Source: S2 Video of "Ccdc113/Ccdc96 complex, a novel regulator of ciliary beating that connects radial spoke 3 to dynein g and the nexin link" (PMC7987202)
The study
The authors work with the swimming single-celled ciliate Tetrahymena thermophila. They delete genes for coiled-coil proteins, including Ccdc113, whose Chlamydomonas counterpart (FAP263) is a known flagellar protein, and examine cilia structure and movement.

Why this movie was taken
It is one of a set of high-speed recordings of wild-type and mutant cells. This one shows cells lacking the CCDC113 gene (CCDC113-KO). Cells in culture medium with Ficoll were held under a coverslip between strips of tape and filmed through a 63x oil lens. No fluorescent marker is described; the image is greyscale, with part of a cell body and cilia projecting from its edge. There is one panel. The first and last frames show the cell edge in different positions; whether this is one moving cell or joined clips is not stated. Recording was at 200 frames/s; about half the file's frames are repeats, so real timing in the file is uncertain. No clock or scale bar is visible.

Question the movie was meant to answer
How do cilia move through their beat cycle (shape, angle swept and rate) in cells without Ccdc113?

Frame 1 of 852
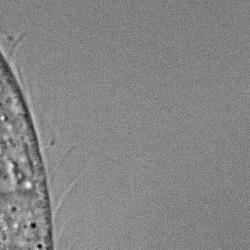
A Tetrahymena cell lacking Ccdc113 lies with part of its flank in view, and its locomotory cilia project from the cortex into the medium. The granules and vesicles inside are cytoplasm, bounded by the smooth cell surface where basal bodies anchor the cilia in rows. Each motile cilium normally contains a 9+2 axoneme: dynein arms slide neighbouring doublet microtubules, and the nexin links and basal anchoring turn sliding into bending. Signals from the central pair, passed through radial spokes, help decide which dyneins pull and when. In wild-type ciliates this gives a fairly straight, wide power stroke, then a recovery stroke in which the bent cilium sweeps back close to the surface. The movie asks whether that switching, and so bend shape, swept angle and rate, still works without Ccdc113.

Here the mutant has clearly assembled long cilia, so the protein is not needed to build them. Several arc outward with their tips leaning the same way along the cell, while another lies nearly against the surface, so they may be at different beat phases. Only a few are sharp, probably because most lie outside the thin focal plane. A single frame cannot show whether they are beating, or which stroke each is in.

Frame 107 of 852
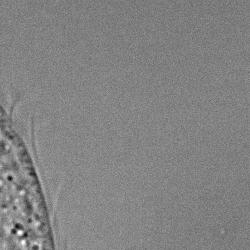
The mutant's cilia make recognisable power strokes, so dynein-driven sliding is still turned into bending without Ccdc113. Near the leading end two neighbours uncurl from the cortex tip first, stand out from the flank, then swing toward the trailing end and fold. A little later another cilium on the flank lifts its tip, straightens to perpendicular or slightly forward of it, and sweeps back to lie along the surface. That sweep takes about ten distinct images, roughly 50 ms if each is one 200 frames/s exposure. The start of the arc is therefore not simply missing here; most sampled tips lean rearward because a cilium stands upright only briefly. Now three shafts lie nearly straight along the flank, probably ending such sweeps.

The cell also glides steadily lengthwise by more than a ciliary length, bringing a narrower end into view. Granules carried along with the flank show it is one cell, while a speck in the medium drifts slowly the opposite way, which argues for swimming and against stage drift. The granules in focus gradually change, probably because the cell rolls as it swims or shifts in depth.

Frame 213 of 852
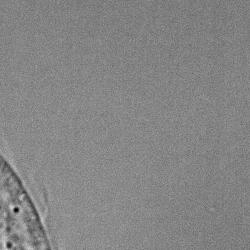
The cilia keep making bends in both directions, so sliding can switch sides along the mutant axoneme. After an interval in which nearly all lie flat on the flank, one lifts as a hook with its tip curled back, uncurls outward, then swings rearward in a smooth arc and folds against the cortex. The curled shape belongs to the end of a recovery stroke and the arc to a power stroke, in the order expected of a normal cycle. The hook appears where a cilium had emerged about 42 distinct images before, whereas the neighbour toward the trailing end appears again after only about 21 or 22. Beats may therefore be irregular from one cilium to the next, although a cilium can also complete a beat out of focus. The flank then goes quiet, and now one hooked cilium hugs the surface, probably the next recovery.

The clear shafts are inclined rearward as soon as they straighten, somewhat later in the arc than the upright cilium seen before, so the starting angle probably varies.

The cell keeps swimming lengthwise, and its tapering end moves farther into view. The speck in the medium continues its slow opposite drift at the same rate, as expected if the cilia push fluid rearward, although slow chamber flow could also carry it.

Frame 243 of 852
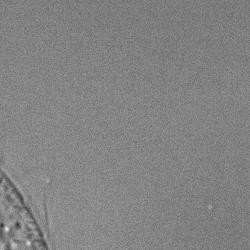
One mutant cilium now passes from a curled, recovery-like shape into a straight, power-stroke-like sweep. Its hooked shaft lifts off the flank, uncurls with its tip still bent, and straightens as it reaches farthest from the cortex. It then swings steadily toward the trailing end, staying fairly straight, until it lies at a shallow angle to the surface. The sweep spans about a dozen distinct images, roughly 60 ms if each is one 200 frames/s exposure. This direction suits the cell's continued forward movement, and the order supports the earlier stroke assignment. Probably dyneins on one side drive the sweep after those on the other have released their bend.

Even at its farthest reach, this cilium leans toward the trailing end by roughly half a right angle from perpendicular. Another cilium of this cell stood upright at the start of its sweep, so a late start and reduced arc belong to this beat and not to every cilium, although tilt out of focus near the tapering end could shorten the apparent angle. One sweep without its return gives no beat rate.

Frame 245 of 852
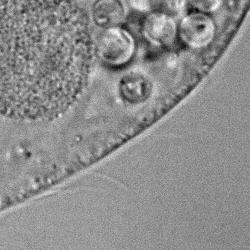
The recording cuts to a new clip here, so the beat followed earlier ends without its return stroke being seen. In a single frame the narrow tip of a cell is replaced by a broad flank with deep cytoplasm, far too abruptly for swimming. This may be another CCDC113-KO cell or the same one later.

The focal plane now passes through the cell's interior. The large, evenly granular body is probably the macronucleus, its texture coming from chromatin bodies and nucleoli, and the round vesicles with mixed contents are probably food vacuoles, suggesting the cell has been feeding. Small granules under the cortex could be mitochondria or mucocysts.

One faint cilium arcs well away from the surface, while at least one other lies lower along it; both tips lean the same way. These look like different beat phases, but with no swimming direction yet, I cannot call the lean rearward or carry over the reduced-arc reading.

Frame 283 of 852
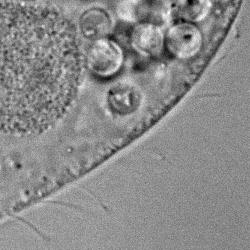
This clip's cilia also cycle between lying against the cortex and reaching out, so the mutant axonemes are still switching their bends. After the outward arc, the cilia fold down or leave focus for a while. Several short tips then emerge along the flank at nearly the same time, and the cilia lengthen into view, their tips moving together toward the broad, vacuole-filled side. Neighbours stay at similar but not identical angles, suggesting some coordination, probably through hydrodynamic coupling and cortical anchoring.

The nucleus and vacuoles shift together the opposite way, roughly along the flank and by less than a ciliary length. If this is swimming and not stage drift, the shared tip motion is rearward and fits the start of a power stroke. Some emerging tips stood near perpendicular, one even slightly forward, so the earlier reduced-arc reading is weaker. Still, only their outer parts were in focus, leaving the full arc and the beat rate unresolved.

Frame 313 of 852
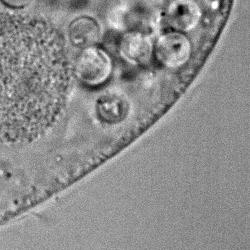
The cilia complete their sweep and fold against the cortex, probably finishing a power stroke. From the outward arc, their tips swing together toward the vacuole-filled side, and the angle to the surface shrinks until the last clear shafts lie almost parallel to it. The late part of the mutant's arc therefore seems intact, so any shortening is more likely at its start.

For a short stretch almost no cilium is sharp, then a few short tips reappear near the forward part of the visible flank, probably the next beat beginning. The return stroke itself is not seen, which is expected if, as in other ciliates, the cilium bends close to the surface and swings sideways out of the focal plane.

The nucleus and vacuoles keep shifting steadily opposite to the sweep, even while these cilia are folded. A cell this small cannot coast in viscous medium, so cilia elsewhere, in other phases, probably drive it, unless the stage is drifting.

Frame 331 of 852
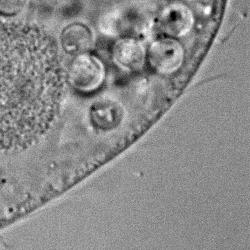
The cilia begin another beat in sequence along the flank, which suggests metachronal coordination persists without Ccdc113. Near the forward part, the tips seen emerging last time lengthen into shafts that reach outward in a smooth curve, swing toward the rear, then fade as they come to lie low against the cortex. As these fade the clearest cilia beside the vacuoles extend, so the activity appears to pass front to back. Wild-type Tetrahymena cilia also beat in metachronal waves (PMC9776847). Each cilium probably starts slightly after its forward neighbour, through fluid and cortical coupling, though different rows crossing focus could mimic this.

The forward shafts stay inclined rearward when fully visible, which again fits a stroke whose early part is missing or out of focus. A small dark point also moves away from the mid-flank, briefly with a short shaft behind it, so it is probably a ciliary tip crossing the focal plane.

Nucleus and vacuoles keep moving forward steadily, as expected if staggered strokes maintain thrust, although stage drift remains possible.

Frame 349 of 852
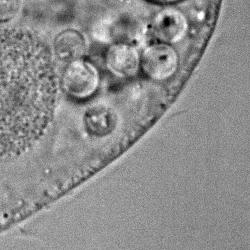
The cilia beside the vacuoles finish their stroke, and another cilium slightly farther forward then starts its own. The rearward pair first reach out in shallow arcs, then drop against the cortex and fade. As they do, a faint tip appears a little forward of them and becomes a clear, nearly straight shaft. It leans rearward at roughly half a right angle to the surface, then shortens and sinks slightly lower, probably as it ends its sweep or tilts out of focus.

This order weakens the earlier front-to-back reading: here the more forward cilium acts after its rearward neighbours. It may belong to the next wave or to a different row, so metachrony remains only a possibility. The dark point off the mid-flank vanishes quickly, as expected of a ciliary tip leaving focus.

Again no cilium is seen in a forward-leaning posture. Nucleus and vacuoles advance together without rearranging, so the whole cell is moving (or the stage drifting), with little internal streaming.

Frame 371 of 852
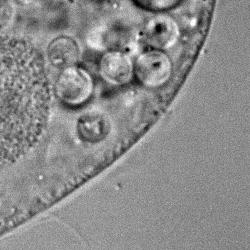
The forward cilia begin a new beat as those beside the vacuoles finish theirs. The rearward shaft shortens and fades against the cortex. Near the forward end, faint, shallow arcs give way to a hooked cilium whose tip turns away from the cell and moves rearward and outward, ending in a broad curve.

Meanwhile, a mid-flank cilium emerges with a curved tip, then stands out pointing roughly perpendicular to the surface, perhaps slightly forward. This is a posture I said was absent from this clip's recent beats, so it weakens the reduced-arc reading: some mutant axonemes may start their sweep from farther forward, although seeing only part of the shaft makes the angle uncertain. By the end, only a dark point remains visible, slightly rearward of where the tip had been. It is probably the same tip crossing focus, as the earlier point was.

Forward cilia starting as rearward ones rest could reflect successive metachronal waves, but different rows remain possible. Nucleus and vacuoles continue forward together.

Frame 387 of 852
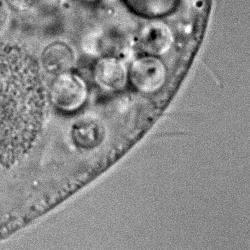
A cilium beside the vacuoles now shows what is probably the end of its recovery stroke. Its tip first creeps toward the cell's front, close against the cortex, then moves away from it faster as the shaft unfolds. It ends nearly straight, leaning somewhat forward of perpendicular, cocked for a power stroke. This corrects my earlier emphasis on absent forward postures: at least some mutant axonemes can reset to a forward start, so a reduced arc cannot be general, though forward is inferred from the cell's shift.

Meanwhile, the curved forward cilium and the mid-flank tip fade, then faint mid-flank shafts emerge and sharpen, inclined rearward as in a power stroke. Forward cilia out of view, mid-flank ones sweeping and the rear one just cocked make a front-to-back phase gradient, which again favours metachronal coordination without Ccdc113, although different rows could contribute. Nucleus and vacuoles keep moving together, so the thrust (or stage drift) continues.

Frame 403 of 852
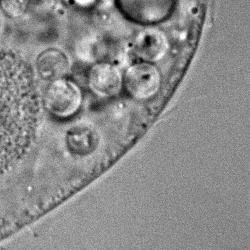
The mid-flank cilia carry through the late part of their power stroke and fold against the cortex. Their shafts, inclined rearward at about half a right angle, swing closer to the surface. One reaches farthest in a long, gently curved arc, then flattens and fades until only faint traces remain beside the cell. The late sweep and its ending therefore look intact in this mutant, probably as dynein activity switches to begin the return.

The rear cilium I called cocked for a power stroke fades while still leaning forward, before any sweep is seen. It may have swung out of focus, so its stroke assignment is only tentative, and the front-to-back sequence is not confirmed by a rear sweep following the mid-flank one.

As the mid-flank cilia settle, a dark tip appears just off the forward flank, probably a new beat starting there, with a faint one close to the rear surface. Nucleus and vacuoles keep advancing together at an apparently steady pace.

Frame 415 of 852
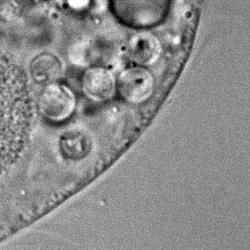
A new beat starts at the front of the visible flank and then appears in a cilium just behind, which again favours front-to-back metachronal coordination in the mutant. The forward tip seen emerging last time moves outward and rearward as its shaft comes into view. The visible part begins near perpendicular to the surface and ends as a long, gentle arc inclined rearward at roughly half a right angle, as expected of a power stroke. Shortly after it starts, a second tip lifts from the cortex slightly farther back and follows a similar outward and rearward course.

The last mid-flank shafts fade meanwhile, so those cilia are probably in recovery. The faint rear tip also moves steadily away from the surface and vanishes, probably leaving focus. It rises alongside the forward cilium, so it may belong to the preceding wave or another row, leaving metachrony unproven.

The near-perpendicular start further weakens the reduced-arc reading, though the shaft bases are hard to see. Nucleus and vacuoles continue forward together.

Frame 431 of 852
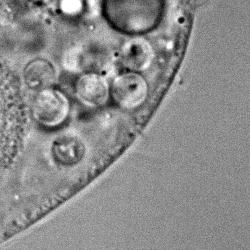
The forward cilia finish their visible stroke and the flank falls nearly quiet, before a cilium beside the vacuoles probably starts recovering for its next beat. The long forward arc fades low against the cortex, and the second tip behind it shifts slightly rearward, then disappears by the time the forward cilia are gone; its full sweep is not seen. These are probably dropping into recovery, or turning out of focus.

Beside the vacuoles, a short, faint trace close to the surface then gives way to a dark tip that moves toward the cell's front, somewhat faster than the cell itself advances. This resembles the forward creep seen there earlier, supporting a recurring recovery stroke in the mutant. The shaft is not resolved, so its bend and starting angle remain unknown. A very faint tip is also appearing at mid-flank.

Activity passing from front to rear fits metachrony, but the phases differ and rows may mix. Nucleus and vacuoles keep advancing together.

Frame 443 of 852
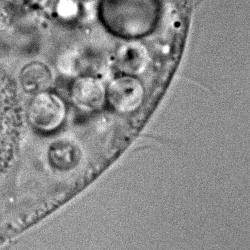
A cilium beside the vacuoles now goes from its cocked posture into the beginning of a power stroke, the step missing when I called the earlier one tentative. Its tip finishes creeping forward, then moves outward as a nearly straight shaft comes into view, leaning forward of perpendicular by about half a right angle. The shaft then swings rearward until its base is about perpendicular while its tip still trails forward, as viscous drag from the Ficoll medium could produce. This mutant axoneme can thus reset and start a sweep from a forward angle, strong evidence against a generally missing early stroke. A cilium at about the same place on the cortex unfolded 28 distinct images earlier, so one beat here probably takes about 140 ms if each image is one 200 frames/s exposure.

Meanwhile, two mid-flank cilia extend with a rearward lean. The more forward of them swings closer to the surface and its visible part shortens into a low arc, while the other remains extended. With the front quiet, mid-flank cilia farther through their strokes and the rear one just starting, front-to-back metachrony again looks likely, though rows may still mix. The cell contents keep advancing together.

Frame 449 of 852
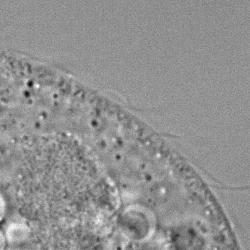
The recording cuts to another clip here, so the power stroke just beginning beside the vacuoles is lost before its end. This may be another CCDC113-KO cell or another view of the same one, and the swimming direction and stroke labels must be worked out afresh.

The cilia along this flank are caught in different shapes, which suggests different beat phases. Toward one end they lie almost flat on the cortex; at mid-flank one forms a low arch close to the surface, as in a recovery stroke, while short, straighter shafts beside it lean outward. Farther along, a long shaft extends well into the medium. All visible tips point the same way along the cell. This graded arrangement could reflect metachrony, but a single moment cannot separate it from cilia of different rows crossing focus.

The large granular body is again probably the macronucleus, with food vacuoles nearby. Short rods set at an angle just beneath the surface are probably docked mucocysts, though mitochondria also lie there.

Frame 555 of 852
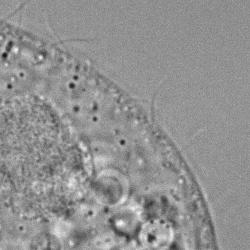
This cell's cilia first beat briskly, then slow at mid-flank, and its swimming slows with them. Early on, a forward cilium uncurls from a hook, stands up, sweeps toward the vacuole-rich side and folds, taking about eight distinct images from upright to flat. Hooks next lift at several places along the flank almost together and are followed by similar sweeps. Nucleus and vacuoles advance away from the vacuole-rich side, so these are rearward power strokes.

After that, one mid-flank cilium stays extended in a rearward arc much longer than its neighbours did, then swings forward while still standing well out from the cortex. Its base tilts past perpendicular first and the tip trails behind, bent rearward. The direction of motion makes this a recovery stroke, not an early power stroke. In wild-type cells the recovery path lies close to the surface (PMC12517402), so a return this far out is probably abnormal, unless the cell's roll turned it into view.

The cell's advance falls to less than half while this happens, probably because fewer cilia are pulling in step. A brief calcium-linked slowing of the whole cell could also do it. Near the front, a forward-leaning and a rearward-leaning shaft diverge from almost the same place, so neighbours are out of phase.

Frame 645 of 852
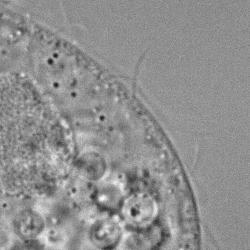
Two mid-flank cilia are now slow to pass from recovery to power stroke, although both can reach a forward start without Ccdc113. The one already moving forward keeps tilting, fairly straight, until it leans steeply toward the cell's front, where it is lost among low shafts. Its rearward neighbour unfolds from a hook, tilts about 50 degrees forward of perpendicular and then stands there, its angle changing by only a few degrees over about a dozen distinct images, some 60 ms at 200 frames/s. Only afterwards does it sweep rearward past perpendicular. Wild-type Tetrahymena cilia show no clear pause when the stroke reverses (PMC12517402), so this hold probably reflects delayed dynein switching. Meanwhile two cilia nearer the front complete straight, rearward power strokes, so the delay is local.

Where the first cilium had stood, a low arch then rises, uncurls and swings forward with its tip trailing, repeating the earlier recovery about 43 images later; such a beat would last roughly 215 ms.

Nucleus and vacuoles advance slowly at first and about twice as fast near the end, around the time the standing cilium resumes its sweep. Thrust and local timing may be linked, but two events cannot show cause. The bright rim of the vacuole beside the nucleus fades, probably from a change in depth.

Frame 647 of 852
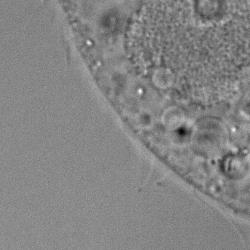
The recording cuts to a fourth clip here, so the cilium still swinging forward at the end of the last one is lost before its power stroke. A differently oriented flank and rearranged nucleus and vacuoles replace the previous ones within two frames, far too fast for swimming. This may be another CCDC113-KO cell or another view of the same one.

The cilia again occupy different postures, probably different beat phases. One lies low against the cortex near one end of the flank, while a faint, gently curved one at mid-flank reaches well out. A second dark tip beside it has no clear shaft, so it is probably a neighbour crossing focus, and another faint arc lies farther along. The visible shafts lean the same way, toward the vacuole-rich side, but without a swimming direction I cannot call that rearward or assign strokes.

The granular body is again probably the macronucleus, bordered by food vacuoles.

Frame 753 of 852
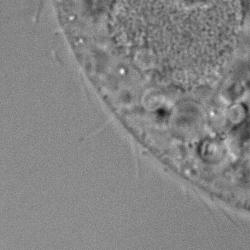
Cilium after cilium along this flank completes a rearward power stroke, so the mutant's beat looks more regular here than in the previous clip. Nucleus and vacuoles advance together, away from the vacuole-rich side, by somewhat less than a ciliary length, which makes the shared lean rearward unless the stage is drifting. Mid-flank shafts first appear near perpendicular or slightly rearward of it, swing back in a smooth curve and fold, each in about ten distinct images. Shafts nearer the vacuoles follow the same course, and twice neighbours emerge together and sweep in parallel, suggesting local synchrony. No shaft is seen standing still or swinging forward while extended; the returns pass unseen, probably close to the cortex or out of focus.

Now a mid-flank cilium has just risen tip first and stands slightly forward of perpendicular, starting its sweep, while those farther back are finishing theirs and lie nearly flat. Because cilia beside the vacuoles began well before this one, the order is not simply front to back. With beats separated by a similar interval, they could equally belong to the preceding wave or to other rows.

The cell's pace stays nearly steady, as expected if thrust is shared among out-of-phase cilia.

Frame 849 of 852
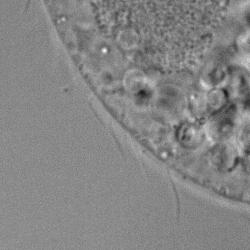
The mutant cilia keep making rearward power strokes as the cell moves on at a nearly constant pace. The upright mid-flank cilium completes its sweep and folds, and others nearer the vacuoles swing back in turn. Later a dark tip lifts from the mid-flank, straightens and sweeps toward the vacuoles. Just after it starts, two cilia farther forward rise side by side with their tips out, stand near perpendicular and swing rearward in parallel, which again suggests that near neighbours beat in similar phase. By the end this pair lies almost along the cortex with tips rearward, while a cilium beside the vacuoles is still out in a smooth rearward arc.

Here the rear mid-flank cilium starts before the forward pair, yet another rear cilium finishes after them, so phase differs along the flank without showing one wave direction. Tip activity tends to recur after roughly 30 to 35 distinct images, about 150 to 175 ms at 200 frames/s, but the rhythm is weak because individual cilia go in and out of focus.

Nucleus and vacuoles advance together, about as far as in the interval before, without rearranging, so out-of-phase cilia probably sustain the thrust, unless the stage drifts.

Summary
Tetrahymena swims by turning dynein-driven sliding of axonemal doublets into alternating power and recovery strokes. The file joins four clips of CCDC113-KO cells (frames 1–244, 245–444, 449–646 and 647–850), possibly different cells. In all four the mutant has built long cilia that beat.

In the first clip, cilia uncurl from the cortex tip first and sweep rearward, some from about perpendicular (by 107), one from well short of it (213–243). In the second, cilia swing rearward and fold (283–313, 387–403); near the vacuoles a tip advances along the surface, unfolds forward of perpendicular and begins a rearward sweep (371–387, 431–443). The third is abnormal. Brisk strokes give way to a mid-flank cilium that swings forward while standing well out from the cortex, and a neighbour held about 50 degrees forward of perpendicular before it sweeps (449–645); swimming slows to less than half meanwhile. In the fourth, successive cilia sweep rearward more regularly (647–849).

Neighbouring cilia often differ in phase while nucleus and vacuoles advance together, so staggered strokes probably sustain swimming; in the first clip a speck drifting the other way argues against stage drift.

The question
The movie answers this partly. Shape: without Ccdc113, cilia still bend both ways, make a fairly straight or gently curved power stroke, fold low at its end and usually recover near the cortex. Angle: starts range from about half a right angle rearward of perpendicular (219) to about 50 degrees forward (577–601), so a reduced arc is not general, but the start is inconsistent. In the wild-type recording (S1 Video), shafts first become clear up to about 35 degrees forward of perpendicular. Rate: only distinct images were used, and timing assumes each is one 200 frames/s exposure. Wild-type activity then repeats every 22–24 images (about 110–120 ms) throughout. Mutant repeats at one place are longer and more variable: about 21 to 42 images in the first clip, 28 in the second, 43 at mid-flank in the third, 30–35 in the fourth. This suggests slower, less regular beating, but it compares a few mutant clips with one wild-type cell in a different focal position. Power strokes themselves take about 8–12 images, close to the wild-type's ten or so, so the extra time is probably spent in recovery and switching.

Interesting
1. A cilium can be held at its forward start. One stands almost motionless for about a dozen images (577–601), then sweeps. Wild-type Tetrahymena cilia show no clear pause at stroke reversal (PMC12517402), and none was seen in the wild-type stretches examined. Ccdc113 with Ccdc96 links the base of radial spoke RS3 to the nexin-dynein regulatory complex (PMC10504270), and loss of the spoke-base protein Cfap91 also makes some cilia pause and beat slowly (PMC9776847). Delayed dynein switching is therefore plausible; moderate confidence in the hold, low in the cause. Counting holds in mutant, wild-type and rescued cells would test it.

2. Recovery may sometimes leave the cortex. In the third clip an extended shaft tilts forward with its tip trailing (541–575), and another does so later at about the same place (631–645). By contrast, the slow forward creep of tips beside the vacuoles (371–387, 431–443) resembles the slow near-surface return of wild-type cilia (PMC12517402). Cell roll could expose a normal return; low to moderate confidence. Three-dimensional tracking of tips would decide.

3. Slow swimming coincides with slow mid-flank cilia (about 510–590), and speed returns near the end of the hold. Lost thrust, or a brief whole-cell response such as a calcium signal, could explain it; low confidence from one event. Imaging calcium with ciliary phase would separate them.

4. Metachrony persists at most irregularly. Front-to-back order appears at 313–331, 403–415 and 431–443, neighbours sweep in parallel at 731–747 and 821–841, and other moments conflict (331–349, 753); rows may mix. Phase maps of single rows would test this.

